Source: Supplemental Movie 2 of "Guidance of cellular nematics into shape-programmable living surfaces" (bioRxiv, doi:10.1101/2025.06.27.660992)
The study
The authors grow confluent monolayers of NIH/3T3 mouse fibroblasts. These elongated cells line up with their neighbours over long distances ("nematic" order), except at points called topological defects, where the alignment is lost locally. The authors measure the forces in these layers and examine how the layers behave when their attachment to the substrate is removed.

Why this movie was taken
It belongs to the tests on unconfined layers, meaning no adhesive micropattern sets the cell orientation. Collagenase, an enzyme that digests the extracellular matrix, is used to release the layer from its substrate. From the text, this appears to be the condition without blebbistatin, the contractility inhibitor used in other movies. The imaging is phase contrast, with no fluorescent marker, in a single panel. The printed clock runs from 0 to 6 min over 22 frames; the caption does not say exactly what 0 min refers to. Other unconfined layers were on soft elastomer (about 3 kPa) coated with fibronectin; the caption does not state the substrate here. Scale bar 250 µm.

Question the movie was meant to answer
How does an unconfined fibroblast layer respond to collagenase, when and where do any changes begin, and do they relate to local cell alignment?

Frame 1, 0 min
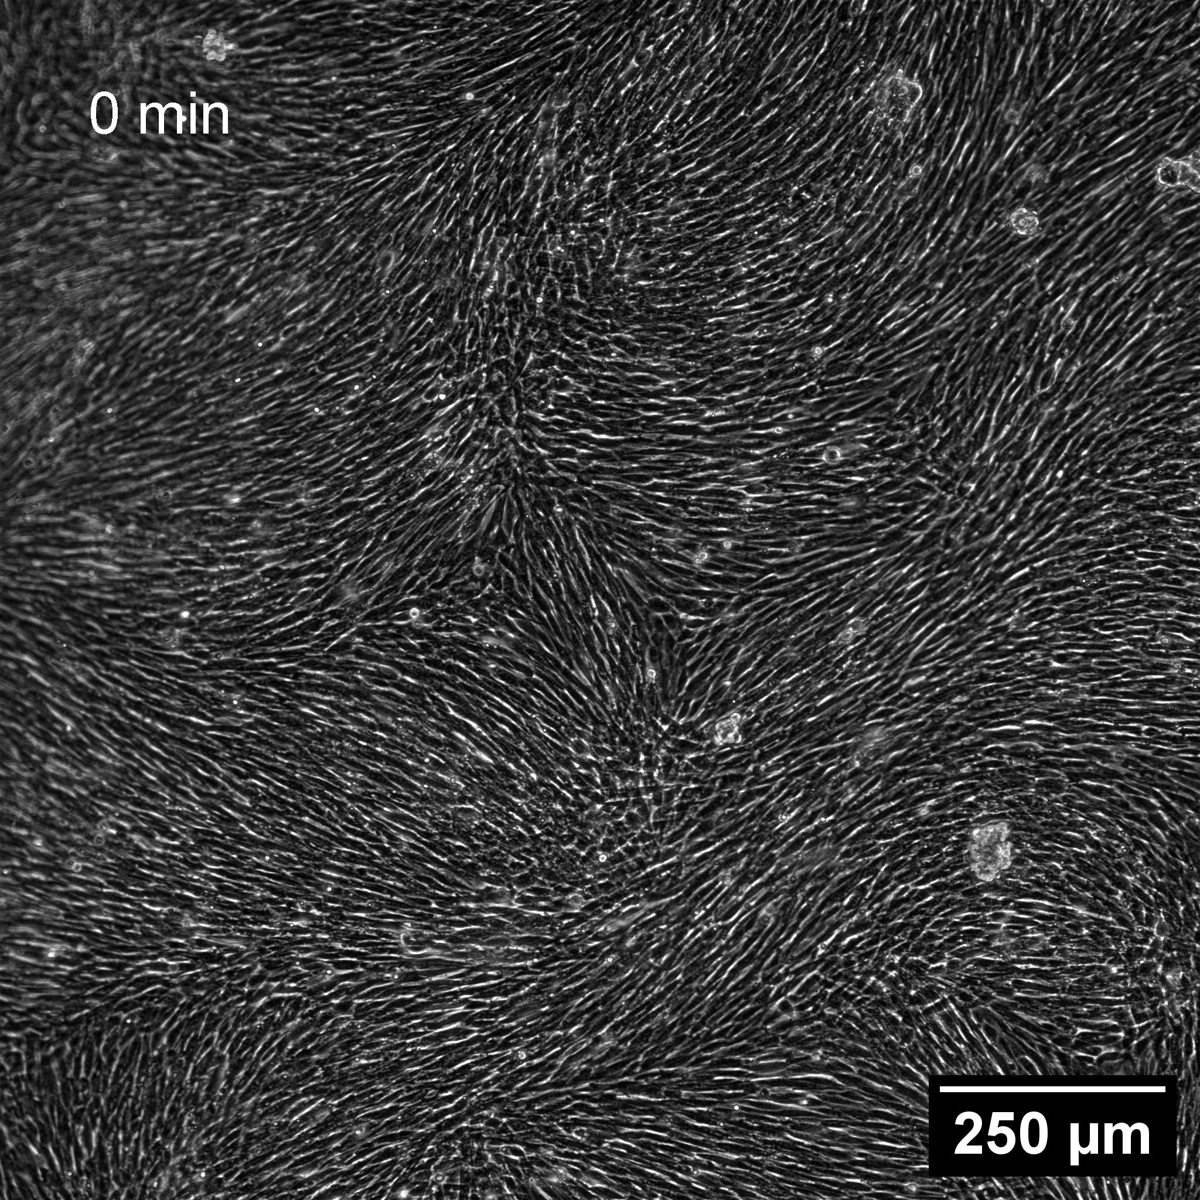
The fibroblasts form a continuous contractile sheet, still closed and attached as far as this frame shows. NIH/3T3 cells are spindle-shaped and, once crowded, align side by side with their neighbours. In fibroblasts generally, actomyosin bundles run mostly along the cell's long axis and pull on neighbours through cell-cell contacts and on the substrate through integrins bound to fibronectin and collagen. Those anchors let the layer hold tension without shrinking. Collagenase should weaken the matrix side of this balance, so tension would have to be carried by cell-cell contacts and any remaining matrix. The test is whether the sheet then holds, tears or retracts, and whether it fails first where alignment is poor.

Here, domains of parallel cells extend for hundreds of micrometres and bend smoothly into one another. Order breaks down locally. Near the centre lie two three-domain junctions about 220 µm apart, both −1/2 defects by the way cell orientation turns around them. One encloses a small triangular patch, with a mesh of shorter, crossing cells about 100 µm below it; the other sits at the lower end of a disordered band of shorter, polygonal cells, perhaps seen end-on or overlapping. Phase contrast shows shape but not stress, so tension is inferred. I see no clear gaps or retracting edges; the few rounded clusters are probably loose or dying cells on top. These misaligned sites are candidates for early failure, not yet shown to be weak.

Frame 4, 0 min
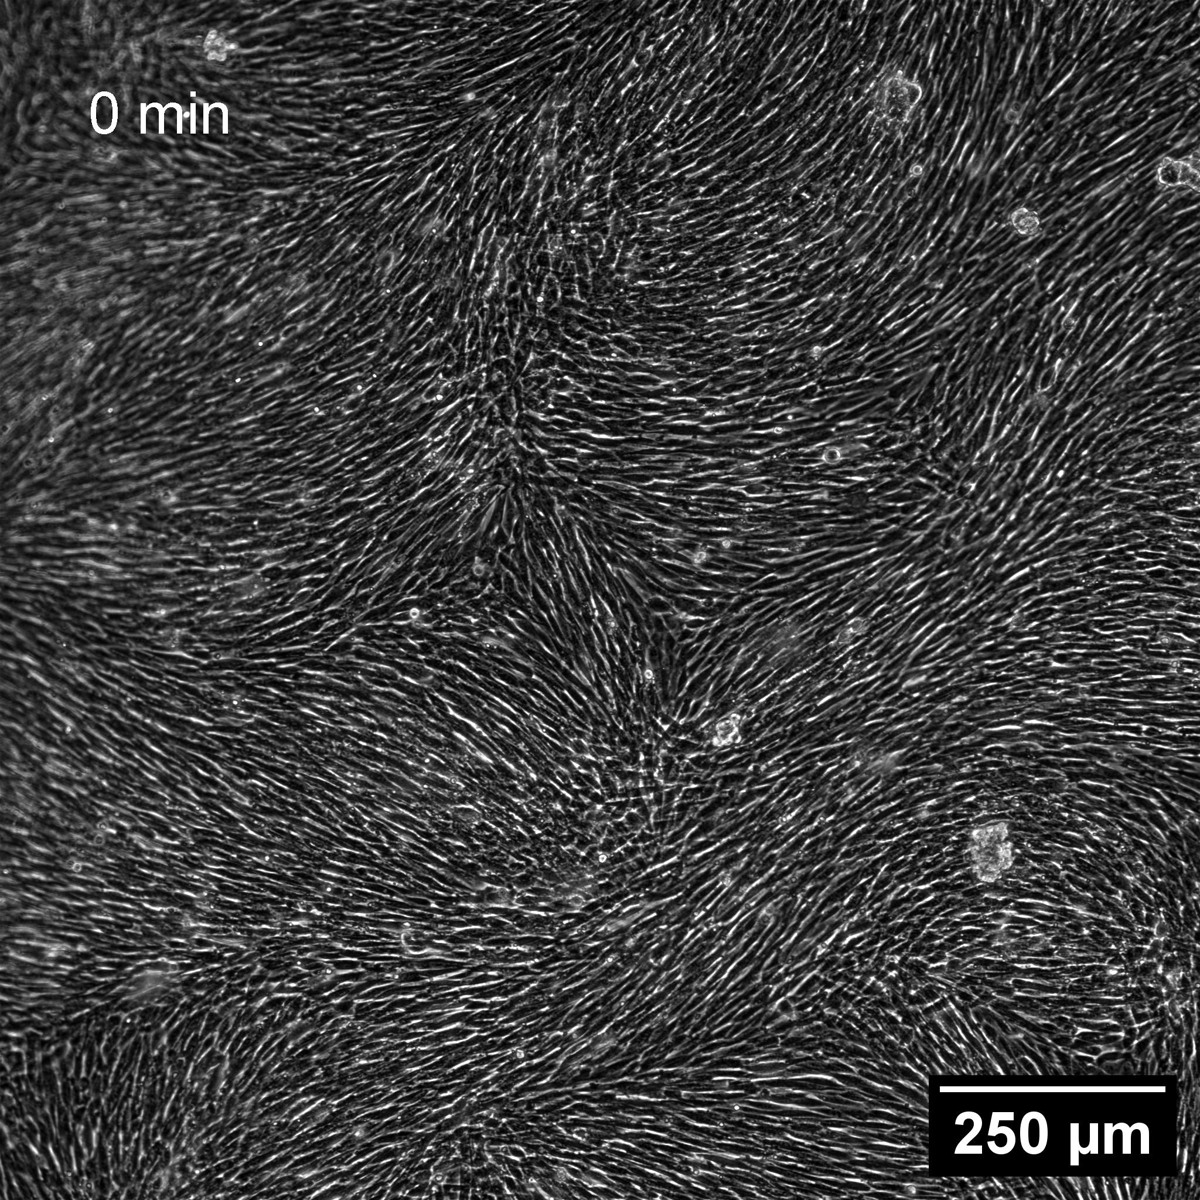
The sheet is still holding: over this interval, under a minute by the printed clock, the fibroblasts keep their positions and alignment, and no gap or retracting edge appears. The three-domain junction at the centre is unchanged, as is the mesh of short, crossing cells below it, so the poorly aligned sites have not yet given way.

Enough attachment therefore remains to balance whatever tension the cells carry. If collagenase is already present, it has probably not yet cut enough matrix links to matter; hidden weakening beneath the cells would not show in phase contrast, and 0 min may not mark the enzyme's addition. The stillness also gives a useful baseline. Fibroblasts generally crawl at tens of micrometres per hour, or less than about a micrometre in this time, so a sudden coordinated shift of many micrometres later would point to mechanical release rather than ordinary migration.

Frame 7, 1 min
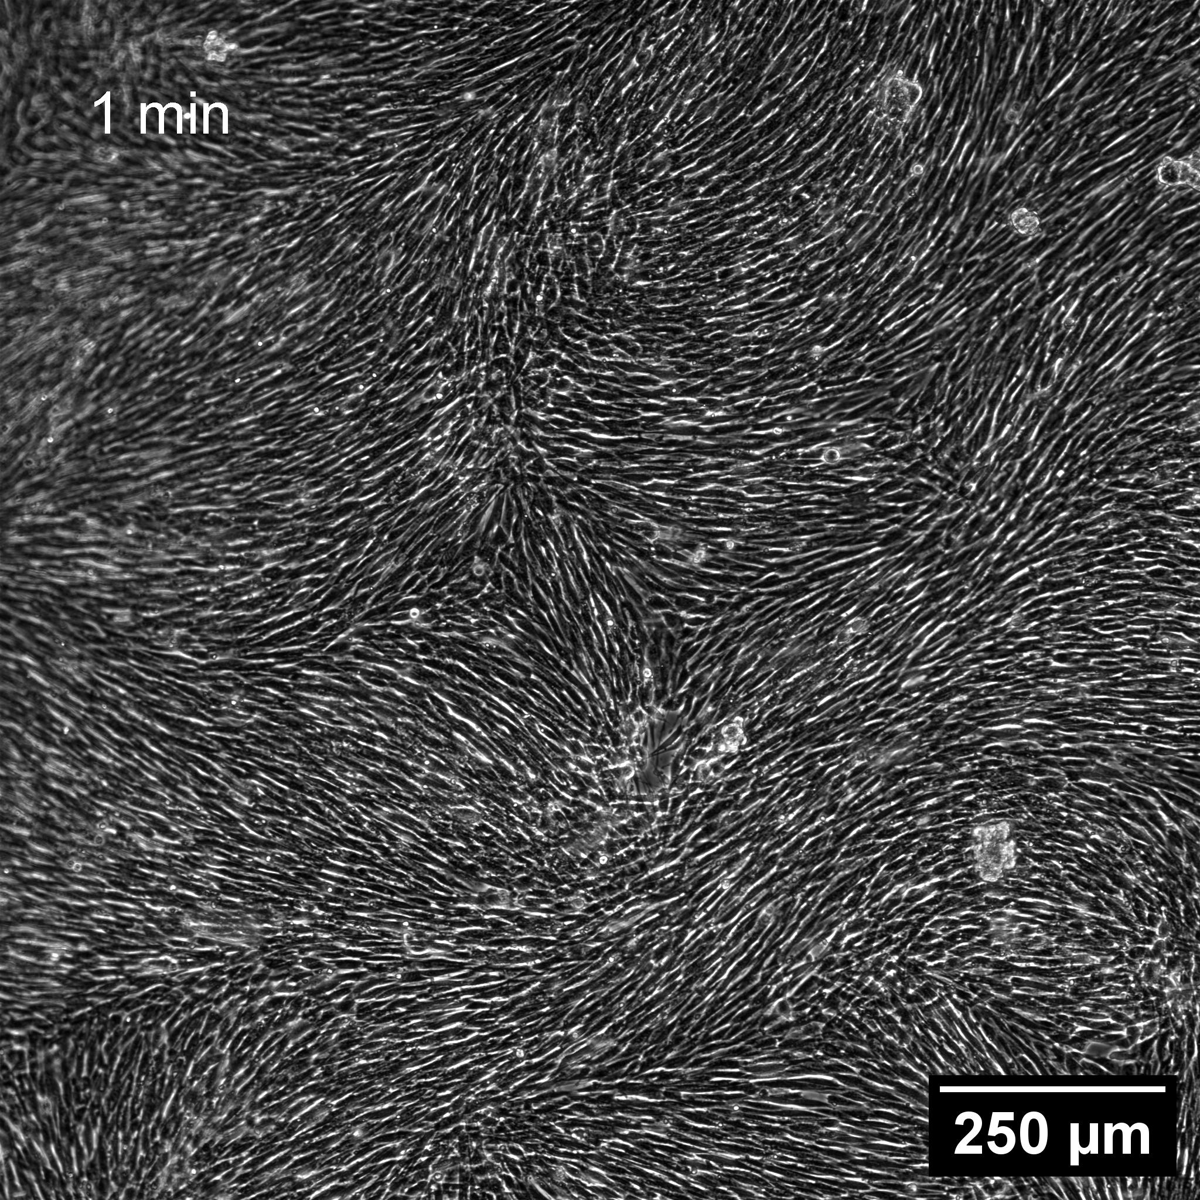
The sheet has failed for the first time: a hole has opened in the mesh of short, crossing fibroblasts below the triangular three-domain junction, and the cells around it are pulling back. The gap is roughly 50 µm wide and 80 µm long, and it appears between consecutive frames, within about 20 seconds. That is far too fast for crawling, so the layer was probably under tension and recoiled elastically once local anchorage or cell-cell contacts gave way. The site had begun to yield: in the preceding 40 seconds cells beside it crept up to 1.4 µm, against about 0.3 µm typical of the layer. Cells at the rim look brighter and more compact, as expected if they shorten and thicken after release, and the neighbouring rounded cluster is pushed or carried slightly away. Fine strands still cross the gap, perhaps retraction fibres, stretched cell processes or leftover matrix.

A second, much smaller opening, about 35 µm long, is probably widening between cells beside another disordered patch at the lower right. The well-aligned domains and both three-domain junctions remain closed, the nearer one about 80 µm from the hole's edge, so poor alignment alone does not decide where rupture starts. The first hole fits weakness or concentrated stress at a disordered site, but a pre-existing local flaw is also possible.

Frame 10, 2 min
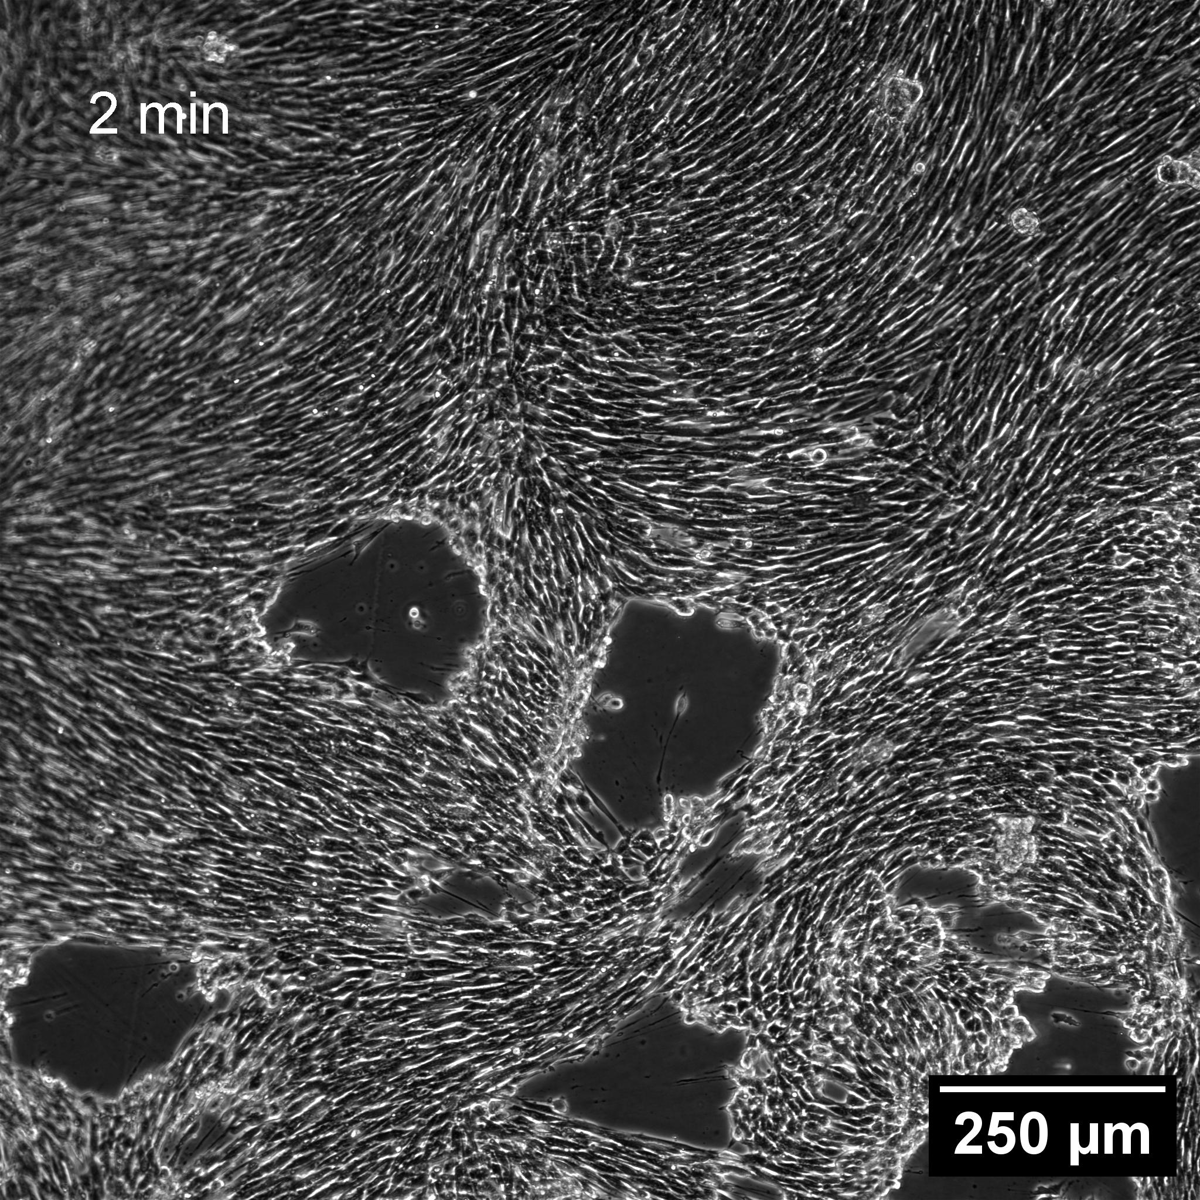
The sheet is now tearing at many places. The first hole has widened from roughly 50 to about 200 µm in a minute, so its rims recoil at more than 1 µm/s, and it has swallowed the triangular junction. A cell bridge that briefly spanned it has parted, and a few cells stay behind on bare substrate, so some anchors outlast the sheet's. Probably, as matrix links are cut, actomyosin tension pulls the freed cells into the layer still attached around them; rim cells lose their spindle shape and pile up into short, rounded forms.

A second large hole began about 110 µm from the other three-domain junction, the only one left near the centre, and now reaches its edge. Both large central holes thus opened close to −1/2 defects, fitting failure near such sites. But other gaps, below the first hole, start as slits parallel to well-aligned cells, with strands along the same axis, so disorder is not required. The disordered band above the remaining junction still holds, as does the whole upper layer. Uneven enzyme access or attachment could therefore matter as much as alignment.

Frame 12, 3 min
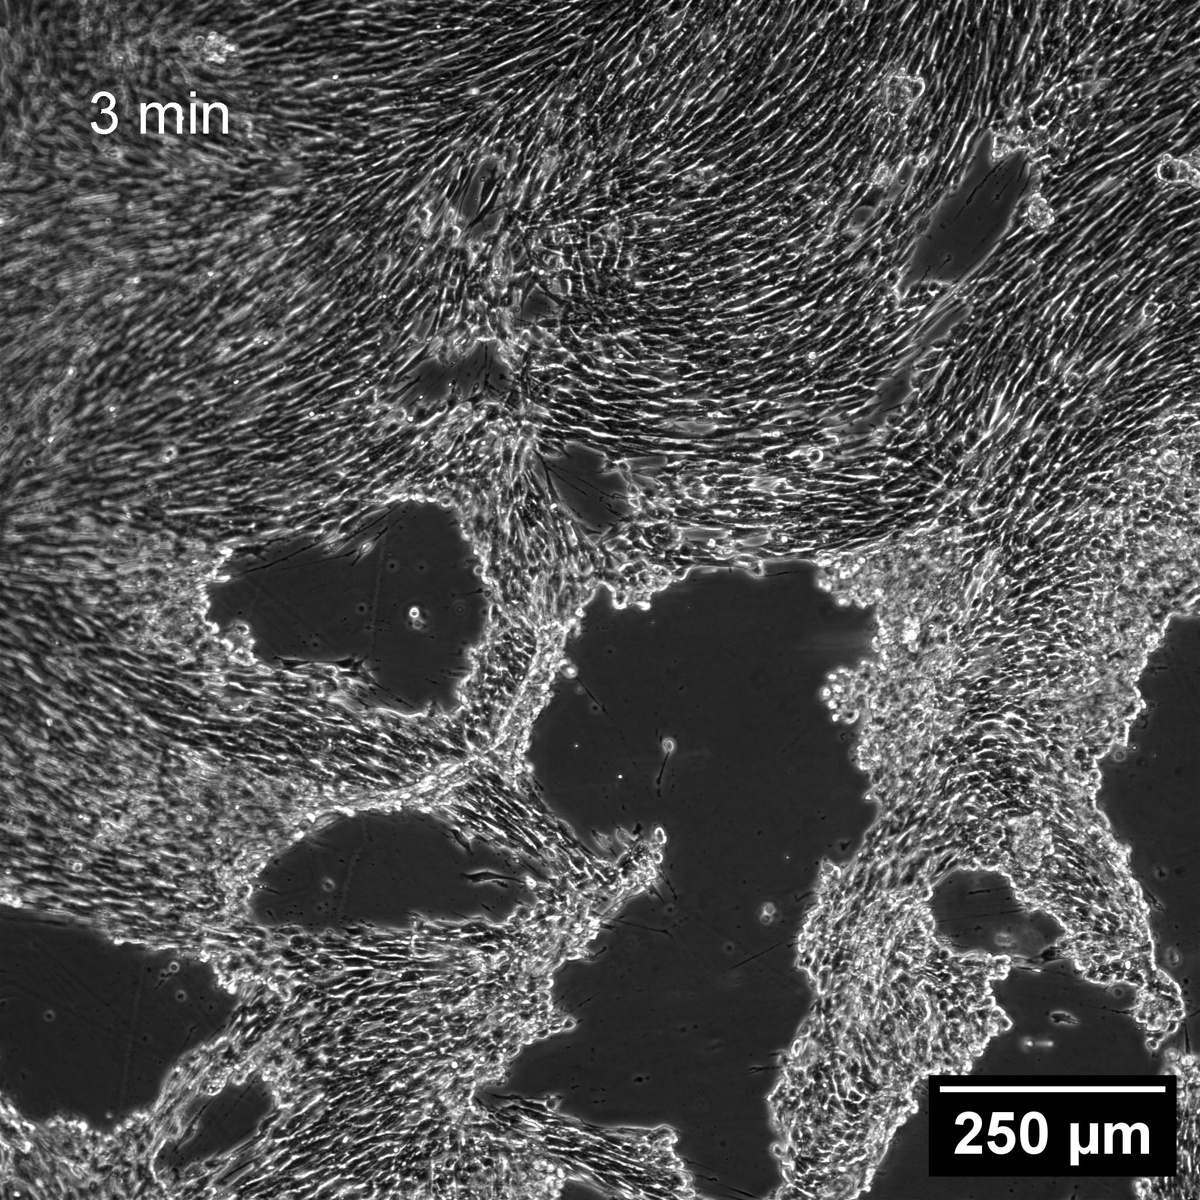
The sheet's remaining links are snapping faster than its tension can redistribute. Within about 20 seconds, the bundle of parallel fibroblasts between the first hole and the triangular gap below tears across the cells' long axis, and its two ends spring apart. This suggests tension along the cells, with their end-to-end links failing. The merged hole is now more than 600 µm long. Freed cells bunch into dense, pebbled margins, while bridges between holes narrow into cords that probably carry concentrated load. One stranded cell shortens toward its still-anchored end, so individual cells were stretched too.

Failure then reaches the upper layer. A row of gaps opens along the disordered band above the three-domain junction, and another on the junction's flank, strengthening the link with misalignment. But toward the upper right, slits open parallel to well-aligned cells, perhaps where side-to-side cohesion is weak. The upper left stays closed, so enzyme access or anchorage may still differ between regions.

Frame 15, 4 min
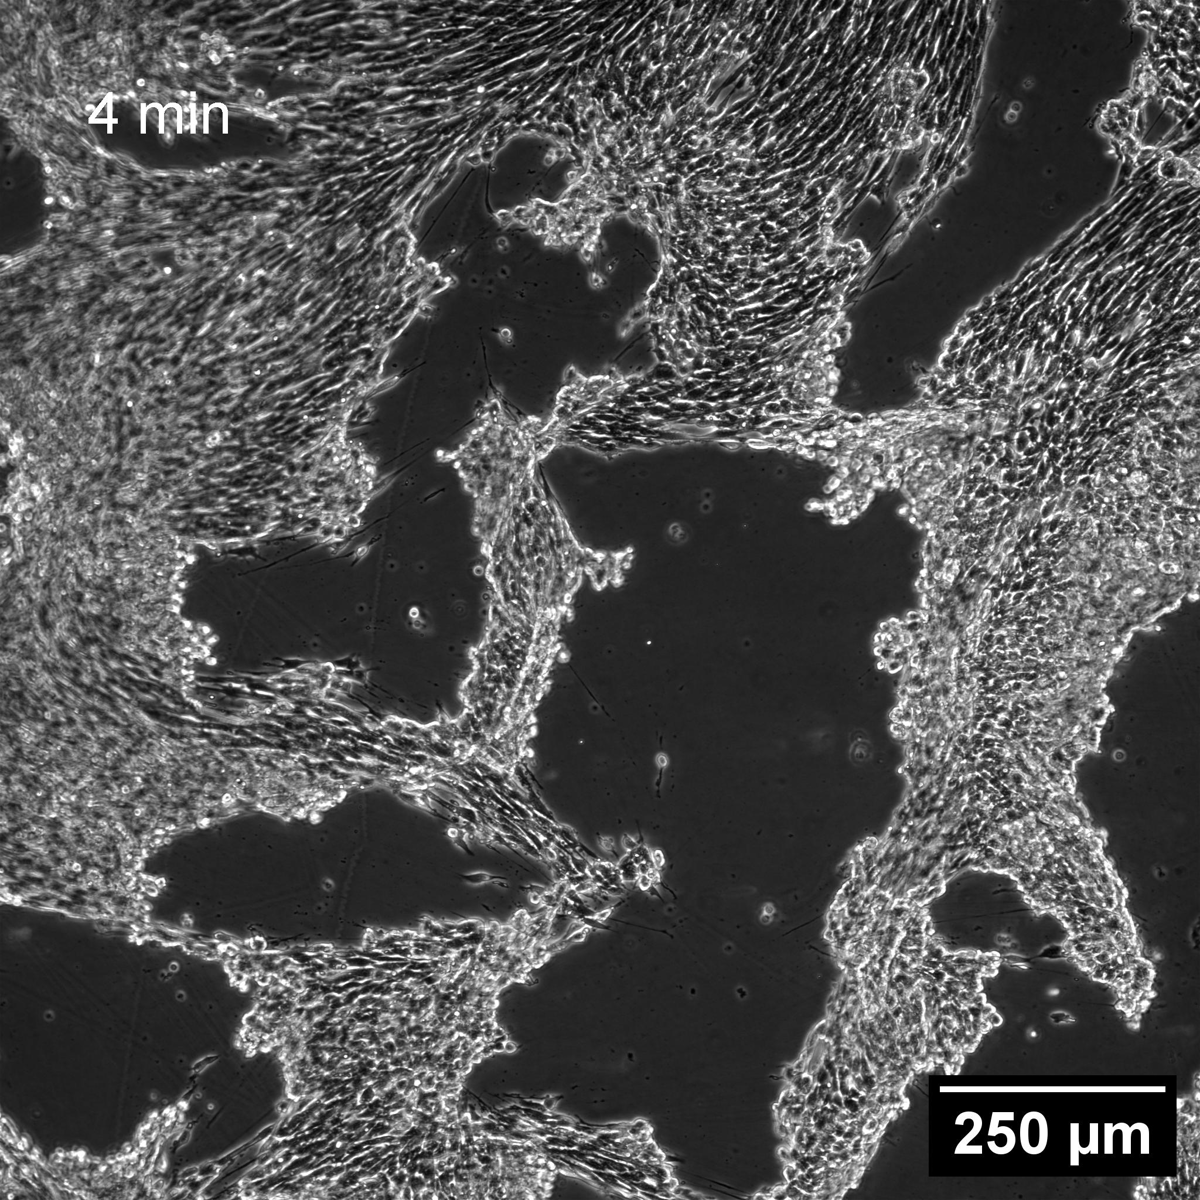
The upper layer now gives way, and its fibroblasts shorten mostly along their own axis. Gaps in the disordered band above the three-domain junction merge with each other and with the hole below, while the upper-right slits fuse into a cleft at least 450 µm long. The curved domain between them, freed at both ends, shrinks from about 380 to 200 µm roughly along its cells, which become short and pebbled. That fits stored tension and actomyosin contraction acting mainly lengthwise. Where cells run parallel to an edge they stay slender and the rim is smooth, probably because their ends remain held.

The strap between the junction's gap and the large central hole thins, then snaps; its ends recoil into clumps about 200 µm apart within roughly 20 seconds. The upper left, so far closed, opens too, including a slit along aligned cells. Its resistance was therefore delay, perhaps from slower digestion or stronger anchorage, and disorder biases where tearing starts without being required.

